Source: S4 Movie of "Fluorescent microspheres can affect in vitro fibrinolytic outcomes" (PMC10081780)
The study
The authors form sparse, 2-D networks of fibrin fibers from purified fibrinogen and thrombin, label them with 20 nm carboxylate-coated fluorescent polystyrene beads, add the enzyme plasmin, and film individual fibers. They vary bead and plasmin concentration. There are no cells.

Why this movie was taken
It is one of four example movies of single bead-labelled fibers during plasmin exposure. Beads were applied at 4.55x10^9 beads/µL. Plasmin was probably 1.0 U/mL, but this is not stated for this movie. Fibers are suspended across 20 µm wide gaps between ridges of optical adhesive. The single greyscale panel shows bead fluorescence (553 nm excitation, 63x epifluorescence), so bright signal reports beads on fibrin. By the methods, imaging starts immediately after plasmin addition, with one image every 30 s for one hour, at room temperature. The printed clock runs 00:00 to 01:00 and is labelled "min", but with 123 frames it most likely reads hours:minutes. Scale bar 10 µm.

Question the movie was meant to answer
What happens to a bead-labelled fibrin fiber's shape, position, attachment and brightness over about an hour with plasmin, and when?

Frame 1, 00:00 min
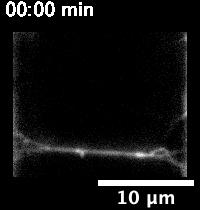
A single fibrin fiber hangs across the gap between two ridges, still continuous and apparently under tension at the moment plasmin begins to act. Thrombin made it by clipping fibrinopeptides from fibrinogen, so that fibrin monomers assembled into half-staggered protofibrils and these bundled sideways into a fiber. Plasmin, a serine protease, cuts fibrin after lysine and arginine residues. In other work, suspended fibers form with built-in tension, so cleavage can either sever a fiber or let it lengthen and sag as load-bearing protofibrils are lost. The movie tests which of these happens here, and whether a coat of adsorbed beads still reports it, since beads could also block plasmin or bridge fibrin strands.

Bead signal runs unbroken along the nearly straight central span, so no full cut is visible. Labelling is uneven: a bright spot with a short side stub, and a brighter stretch toward the opposite end, are probably bead clusters, thicker fibrin or remnants of side branches. Near both ridges the fiber splays into fainter strands, one side including a small loop, which suggests that several branches share the anchoring load. Bead brightness cannot by itself give fiber thickness, and any molecular cleavage already under way would be invisible.

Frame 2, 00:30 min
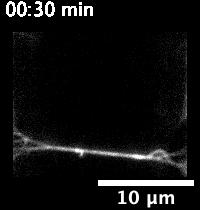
The fiber is still carrying load after 30 seconds in plasmin: it has neither been severed nor sagged, which is unsurprising so early. Bead signal stays continuous along a straight span. The stubbed spot and the brighter stretch, which serve as markers on the fibrin, keep a separation of about 6 µm, so there is no measurable lengthening between them. Plasmin may already have cut some protofibrils, but enough intact strands remain to hold tension.

The span has tilted by about 2°, its looped end shifting by a few tenths of a micrometre, partly toward the opposite ridge. A faint oblique strand that ran from that ridge toward the loop is also harder to see, and the place where it meets the ridge sits slightly lower. Lost or loosened side support could have shifted the balance of forces, though this is a guess. The fork beyond the loop still has both of its branches. The fiber looks brighter and its anchoring branches crisper, while ridge haze has dropped; better focus explains this more simply than added beads or thicker fibrin.

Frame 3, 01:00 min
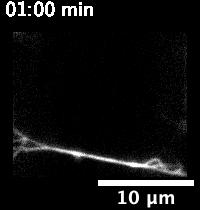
The fiber probably yields at one anchorage rather than along its span, within its first minute in plasmin. At the looped end, the two branches reaching the ridge no longer form an open fork: one is lost or folded onto its neighbour. The loop has moved about 1 µm sideways and 0.5 µm toward the opposite ridge, whose attachments barely move, and the span's tilt doubles from about 5° to 11°. That fits a branch being cut or loosened, letting residual tension pull the junction inward while the remaining strand carries load.

The span stays nearly straight, and its two bright markers remain about 6 µm apart, so it swings with no measurable lengthening. Fainter material higher on that ridge moves the same way by a similar amount, so a moving anchor is an alternative. The oblique trace there now slopes differently, as if a side strand had come free, but it is too faint to be sure it is the same strand.

Timing suggests a second cause. In all three companion movies of bead-labelled fibers, an anchorage or the span also shifts abruptly in this same half minute. Liquid flow as plasmin was added could therefore have disturbed weak attachments, alone or together with cleavage. Brighter bead signal does not show thicker fibrin, since focus or display scaling would also explain it.

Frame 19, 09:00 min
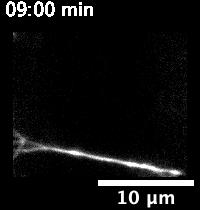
The fiber loses the open structure of its looped anchorage but remains suspended through nine minutes in plasmin. Most of the change comes early. By about 02:30 the loop is collapsing against the fiber, and by 03:30 the frayed strands have gathered into a compact, bead-bright end. A faint bulge returns near 05:00, and by 05:30 to 06:00 it has flattened while haze appears along the opposite flank near the tip. The loop material is therefore probably folded or rotating around the fiber rather than digested away. Little changes after 06:30.

Both span markers have slipped roughly 0.3 µm farther toward the opposite ridge, still about 6 µm apart, as if the weakened end gave slightly and residual tension took up the slack. Some built-in tension has then probably been spent already. Plasmin cutting anchoring strands is the likely cause, though peeling from the adhesive would look similar. The span stays straight, so something still holds that end, most likely the fainter strand that runs on from the bright tip toward the ridge. Brighter tip signal probably reflects beads crowded together by folded fibrin.

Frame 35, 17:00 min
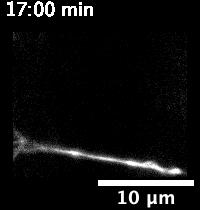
The fiber stays suspended and uncut through 17 minutes in plasmin, and only the material at its weakened end rearranges. At 09:00 a faint strand lay along one flank near the bright tip. By 10:00 that flank is fainter and a small bulge stands on the opposite side, just behind the tip. The bulge flattens around 12:00 to 13:00, as haze returns to the first flank. Between 14:00 and 15:30 it opens into a tiny hollow loop while that flank is at its clearest, so it is a strand bowed off the fiber and joined at both ends, not a solid clump of beads. It flattens again at 16:30 and is back at 17:00. This alternation fits a slack, bead-coated remnant of the old loop flopping or rolling around the load-bearing core, and supports my earlier view that it was folded rather than digested.

The last few micrometres now look slightly kinked, while the rest of the span stays straight with its markers almost fixed, so the core still carries tension. Cleavage is therefore slow, or beads shield or bridge the remaining fibrin; the movie cannot separate these. The opposite anchorage blurs and sharpens repeatedly, which is focus drift rather than strand loss.

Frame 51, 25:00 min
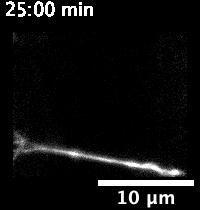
The fiber holds through 25 minutes in plasmin, still uncut, while the slack material at its weakened end changes sides. At 18:30 the strand bows off once more as a tiny hollow loop behind the tip. It shrinks by 19:30 and has flattened by about 21:00 into a low, bead-bright hump. As it goes, a strand with a narrow dark slit beside it appears on the opposite flank nearer the tip, plainest from 20:30 to 23:30 and fainter by 25:00. Hump and flank strand have traded places repeatedly since 04:00, so the slack remnant, or the whole kinked end, is probably rolling about the core. Digestion would not keep restoring it.

The kink beside the hump persists, so the last few micrometres probably carry load off-axis, through whatever strands remain. The rest of the span stays straight, with its markers still about 6 µm apart and shifted no more than roughly 0.1 µm in the sharp views. Any plasmin cleavage along the core therefore has not yet produced measurable lengthening. The span's dimming and broadening around 22:30 reverses within a minute, so it is defocus, not bead or fibrin loss.

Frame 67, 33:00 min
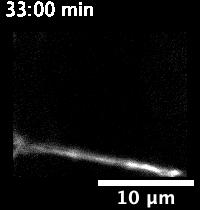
The fiber still bridges the gap uncut after 33 minutes in plasmin, and its only visible rearrangement is again in the slack material at the weakened end. The hump comes and goes: it is low around 26:30, stands up at 28:00 with a separate strand arching over it, flattens by 28:30 to 29:30, and rises once more at 30:00 to 30:30. From 31:00 it sinks, and by 33:00 it blends into a nearly smooth slope. Each time it falls, signal gathers on the opposite flank near the tip, where a distinct strand is visible at 32:00. Focus loss alone does not explain this, because the exchange also shows in sharp views. The slack remnant has probably rolled to the other side rather than been digested, and it spends more of this interval there than before.

The kink looks shallower, but the tip and both span markers hold their places within about 0.2 µm, so the fiber shows no lengthening or further slip. Any plasmin cleavage still leaves enough fibrin to carry tension, and signal still runs from the tip toward the ridge. The span's fading and widening at 33:00 resembles earlier reversible defocus, so it is not evidence of thinning or bead loss.

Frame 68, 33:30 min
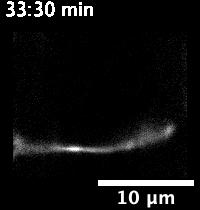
The fiber lets go at its weakened end: within 30 seconds the bead-bright tip swings about 4.5 µm sideways and the straight span becomes a curve. Nothing is visible bridging the tip to the ridge, so the last load-bearing fibrin there has probably failed, though a faint or out-of-focus tether could remain. Plasmin thinning those strands until they snapped would explain a long hold followed by abrupt release; peeling from the adhesive could look the same.

The opposite anchorage holds, and bead signal runs continuously from it to the tip, so the core was not cut mid-span. The markers remain about 6 µm apart, and the fiber from the near marker to the tip shortens only a few percent in projection. Such weak recoil suggests less stored tension than I had inferred, or fibrin stiffened by bridging beads. The freed half looks dim and broad, with haze along its concave side, probably from tilt out of focus or motion rather than bead loss.

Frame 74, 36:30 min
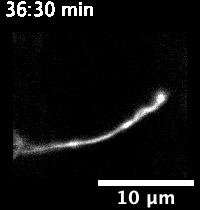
The freed fibrin fiber now behaves as a flexible rod held at one ridge. Its tip barely moves until 34:30, then swings on, ending about 3.4 µm from its 33:30 position and farther from the ridge it left. Still no strand bridges that gap, which strengthens the case for full detachment. Thermal motion, fluid flow or relaxing bending stress could drive the swing; plasmin need not be cutting during it.

At 35:00 the fiber seems to stop at the near marker, but it is continuous again by 35:30, so the free part had tilted out of focus rather than been severed. The markers stay about 6 µm apart and the far marker to tip about 4.6 µm, so no digestion or shortening is measurable. Bead signal returns strongly, supporting defocus over bead loss. The hump flattens at 35:30, with haze on the concave side, then reappears, as if the slack strand still rolls around the core. The smooth curve means the fibrin keeps some bending stiffness, though whether beads contribute is unknown.

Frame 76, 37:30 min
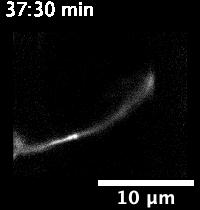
The fiber swings farther from the ridge it left, and now the part nearest its surviving anchorage turns too. The tip moves about 2 µm, mostly after 37:00. The near marker, which had barely followed earlier swings, shifts about 0.8 µm the same way, so the fibrin between it and the ridge has rotated by several degrees. Bending has therefore reached the base, perhaps because drag or thermal motion pushes on a longer lever. Plasmin softening the remaining anchoring strands would look similar, but the branched attachment itself stays in place.

From the near marker outward, bead signal fades and widens by 37:00 and more by 37:30, while the marker stays sharp. That gradient fits a free part tilting out of the focal plane, as it did around 35:00, better than bead loss or digestion along the core. The near marker-to-tip distance falls only about 5% in projection, which tilt could explain. The far marker and hump are too blurred to judge for cleavage or lengthening.

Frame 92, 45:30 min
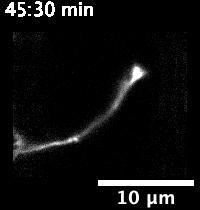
The freed fiber keeps wandering around its surviving anchorage, and its reversals favour thermal motion or fluid flow over steady relaxation. The tip swings back toward the ridge's level by 39:00, away by 41:30, partly back by 43:00, then away again, each time by about 1 to 2 µm. The near marker shifts by only a few tenths of a micrometre and reverses too, which weakens my suggestion that plasmin was softening the base.

At 44:00 the outer half sharpens while the anchored half blurs, confirming that the fiber tilts in depth and that its fading was defocus, not bead loss. The far marker reappears about 4.4 µm from the tip, close to its earlier spacing, so no clear digestion has shortened that end. By 45:30 the fiber bends more steeply beyond the near marker, and the tip becomes a bright wedge. The bead-coated loop remnant has probably folded or turned end-on there; saturated signal cannot show added beads or fibrin. Bead signal still runs continuously to the ridge.

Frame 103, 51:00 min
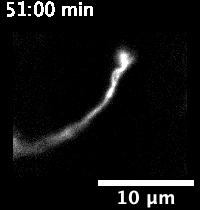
The freed fiber keeps swinging about its surviving anchorage, still without visible severing or digestion. Its tip barely moves until 46:30, dips back toward the ridge it left by 47:30, jumps about 2.7 µm away by 48:00, returns by 49:00, then swings away again by 51:00. These reversals fit thermal motion or flow. The near marker drifts up to 1 µm the same way, so the base bends too, but it is too blurred to judge softening.

The kink near the tip looks sharp at 50:00 and almost straight at 48:00, as if the fiber rolls about its axis or flexes at a compliant spot, which plasmin may have thinned. At 51:00 a narrow slit appears beside the kink. The slack strand has probably lifted off the core again, so it still exists after 51 minutes.

The markers remain about 6 µm apart and the far one about 4.2 µm from the tip. From 47:30 even the fixed anchorage blurs, so a focal shift, added to fiber tilt, explains the fading.

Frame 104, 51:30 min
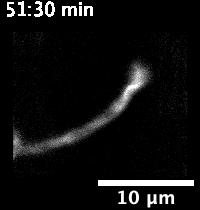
The freed fiber swings back toward the ridge it left, another reversal that fits thermal motion or fluid flow better than steady relaxation. Movement grows along the lever: about 0.6 µm at the near marker, 1.7 µm at the far marker and 2.6 µm at the tip, all within 30 seconds. Beyond the near marker, the fiber turns by roughly 11 to 13° with its kink largely kept. Bending is therefore spread between the anchorage and the far marker, so this swing gives no support to my guess of a plasmin-thinned, compliant spot at the kink.

The markers stay about 6 µm apart and the far one about 4 µm from the tip, so there is no measurable digestion or lengthening. Bead signal remains continuous to the ridge. The tip fades while a short stretch at the kink stays sharp, which fits tilt out of focus rather than bead loss. The slit is no longer resolved, so blur or refolding of the slack strand could both explain its disappearance.

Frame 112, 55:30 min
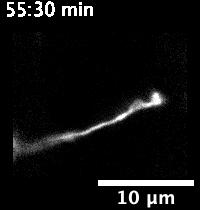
The freed fiber hooks inward at its tip at 52:00, then straightens by 55:30 in back-and-forth swings rather than one smooth recovery. The tip drops about 2.8 µm toward the ridge it left by 52:30, returns 1.7 µm by 53:00, and drops again by 54:00. By 55:30 it lies about 4.4 µm from its hooked position, without visibly reattaching. The near marker ends within about 0.2 µm of where it was, while the fiber turns roughly 15° between the markers and 45° beyond the far one, placing most of the bending in the outer fiber. Since that part is sharp at 55:30, it has probably straightened rather than merely turned edge-on, so the earlier curve was not a fixed set. The reversals favour thermal motion or flow over simple elastic recovery.

The hump is hidden at 52:00, shows as a shoulder at 53:00, and stands clear by 55:30, separate from a bright knob projecting at the tip. The slack loop remnant thus persists, its changing profile favouring rolling about the core over plasmin digestion.

The markers remain about 6 µm apart and the far one about 4.2 µm from the tip, so no progressive shortening is measurable. The outer fiber's fading at 54:30 to 55:00 reverses within 30 seconds, fitting tilt rather than bead loss.

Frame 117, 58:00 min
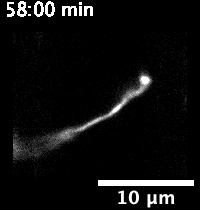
The freed fiber bends away from the ridge it left, then almost stops, still anchored at the opposite ridge and with no visible new cut. The tip travels about 2 µm by 56:30 but only a few tenths of a micrometre afterwards. The near marker moves about 0.3 µm, while the fiber turns roughly 7° between the markers and 17° beyond the far one, so bending is again concentrated in the outer part. This move, then pause, suits intermittent thermal motion or flow on a flexible rod, with no need for active plasmin cleavage.

The outer fiber blurs by 56:30 while the near marker stays sharp; by 58:00 the reverse holds, so the fiber has tilted in depth. Sharp again, it keeps its markers about 6 µm apart and the far one about 4.3 µm from the tip, showing no measurable digestion.

The knob at the tip becomes a rounded bead-bright spot and the hump a low shoulder, probably as the loop remnant turns or refolds.

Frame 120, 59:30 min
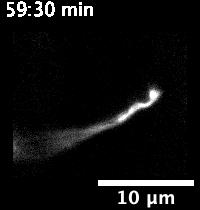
The freed fibrin fiber swings back toward the ridge it left, still uncut, undoing most of its previous excursion. The tip moves about 0.3 µm by 58:30, 1 µm more by 59:00 and another 0.6 µm by 59:30. The far marker dips, recoils and dips again, a jitter better explained by thermal motion or flow than by steady elastic recovery. The parts on either side of that marker turn by a similar 7 to 8°, so most of the bending now lies closer to the anchorage.

At 59:00 the slack strand arches off the core behind the tip, then flattens into a shoulder by 59:30. The loop remnant has therefore survived 59 minutes in plasmin. The far marker stays about 4 µm from the tip, with no measurable digestion. The anchored half, including the fixed base, blurs strongly through defocus; bead signal still reaches the ridge, but softening or strand loss there cannot be judged.

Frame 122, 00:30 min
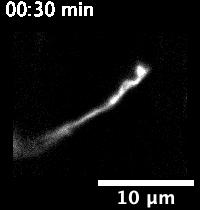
The freed fibrin fiber swings away from the ridge it left yet again, still uncut just past one hour in plasmin (the clock has rolled over, so 00:30 is 60:30). The tip moves about 0.9 µm by 60:00 and another 1.9 µm by 60:30. In that second step the near marker shifts about 0.5 µm and the parts on either side of the far marker turn by a similar 8 to 9°. Most bending therefore lies toward the anchorage, as thermal motion or flow on a held rod could produce.

At 60:00 haze spreads off the concave side behind the tip, probably the slack loop remnant lifted out of focus, and by 60:30 it is a shoulder on the core again. The outer fiber's dimming reverses too, fitting tilt rather than bead loss. The markers stay just under 6 µm apart and the far one about 4.3 µm from the tip, so plasmin has caused no measurable shortening. The base remains too blurred to judge strand loss there.

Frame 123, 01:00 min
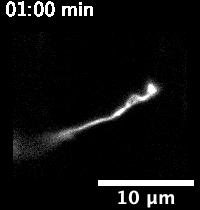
The freed fiber swings back toward the ridge it left as the movie ends at 61:00 on the rolled-over clock, still held at the other ridge and not visibly cut. The tip moves about 2.2 µm, the far marker 1.4 µm and the near marker 0.4 µm. The parts on either side of the far marker turn by roughly 9 and 11°, another reversal that fits thermal motion or flow on a flexible rod.

Behind the tip, the slack strand bows off the core into a small loop with a dim center, as it did at 18:30, so this remnant outlasts an hour in plasmin. The markers remain about 6 µm apart and the far one about 4.3 µm from the tip. Near marker to tip now spans about 10.2 µm, against 10.7 µm while the fiber was held at both ends. That loss of roughly 5% is as expected from slight recoil, tilt or folding of the tip, and is too small to show digestion.

Over the hour, then, one anchorage first closed up in the opening minutes and failed around 33:30, probably from plasmin cleavage though peeling remains possible. In other work, most fibers without beads were cut within 15 to 80 seconds at a far lower plasmin dose (PMC11703044), so beads may have slowed digestion here, but this movie has no unlabelled fiber for comparison.

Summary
A fibrin fiber is a bundle of protofibrils, and a suspended one holds tension through its anchoring strands. Plasmin cuts fibrin, so it can weaken either the span or the attachments. Here the fiber began straight and uncut, with a looped, branched anchorage at one ridge. That anchorage rearranged first: its fork closed by about 01:00 and its loop collapsed into a compact end by about 03:30, while the markers slipped 0.5 to 0.7 µm in all toward the other ridge. The fiber then held for about 30 minutes, with only slack material near that end trading sides, as if rolling about the core.

Between 33:00 and 33:30 the weakened end let go and the tip swung about 4.5 µm sideways. Until 61:00 the fiber bent and swung about its surviving anchorage, repeatedly reversing. Its markers stayed about 6 µm apart, so plasmin neither visibly severed nor measurably lengthened the core. Anchorage cleavage is probable, but not proven.

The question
This movie answers the question partly. Shape, position and attachment are clear: the fiber stays straight and suspended (00:00 to 33:00), detaches at one end (33:30), then remains as a moving fiber held at the other ridge, sometimes curved and sometimes nearly straight (37:30, 55:30, 61:00; the last is printed 01:00 because the clock rolls over). The cause of the early anchorage change is less certain. A shifting anchor could mimic part of it, and fibers in the three companion movies also shift abruptly between 00:30 and 01:00, so flow from adding plasmin may have contributed.

Brightness is not settled. Bead signal persists on the fiber throughout, but focus, tilt, saturation and folding hide any modest bead loss or gain. Without plasmin-free and unlabelled controls, the movie cannot show whether plasmin caused the release or beads slowed digestion. In other work, most fibers without beads were cut within 15 to 80 seconds at a far lower plasmin dose (PMC11703044), which makes slowing plausible.

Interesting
1. The fiber barely recoiled on release: near marker to tip shortened by only about 5% in projection. A companion fiber with the same bead dose instead collapsed to its anchorage within about a minute of cleavage. Here beads may have locked in the strain, or the early slip may have already spent the tension. I am moderately sure of the weak recoil, but not of its cause. Cutting fibers by laser without plasmin, with and without beads, while tracking markers in three dimensions would test this.

2. A slack strand bowed into a loop several times between 14:00 and 18:30, and a similar one appeared at 61:00, although the anchoring strands failed. In other work, fibers that lost tension resisted plasmin even after a second dose (PMC4340865), so slackness itself may protect this strand; bead cover, thickness or a peeled anchorage would also fit. Sameness is likely; protection is a guess. Labelling fibrin directly, varying bead dose and adding a plasmin inhibitor would help.

3. The freed fiber swung by micrometres, reversing within 30 to 60 seconds. Slack fibers show thermal wavering in other work (PMC4340865), but flow or plasmin softening could add to it. The motion is certain, its cause open. Faster imaging with flow tracers, comparing mechanically freed fibers with and without plasmin, could separate them.

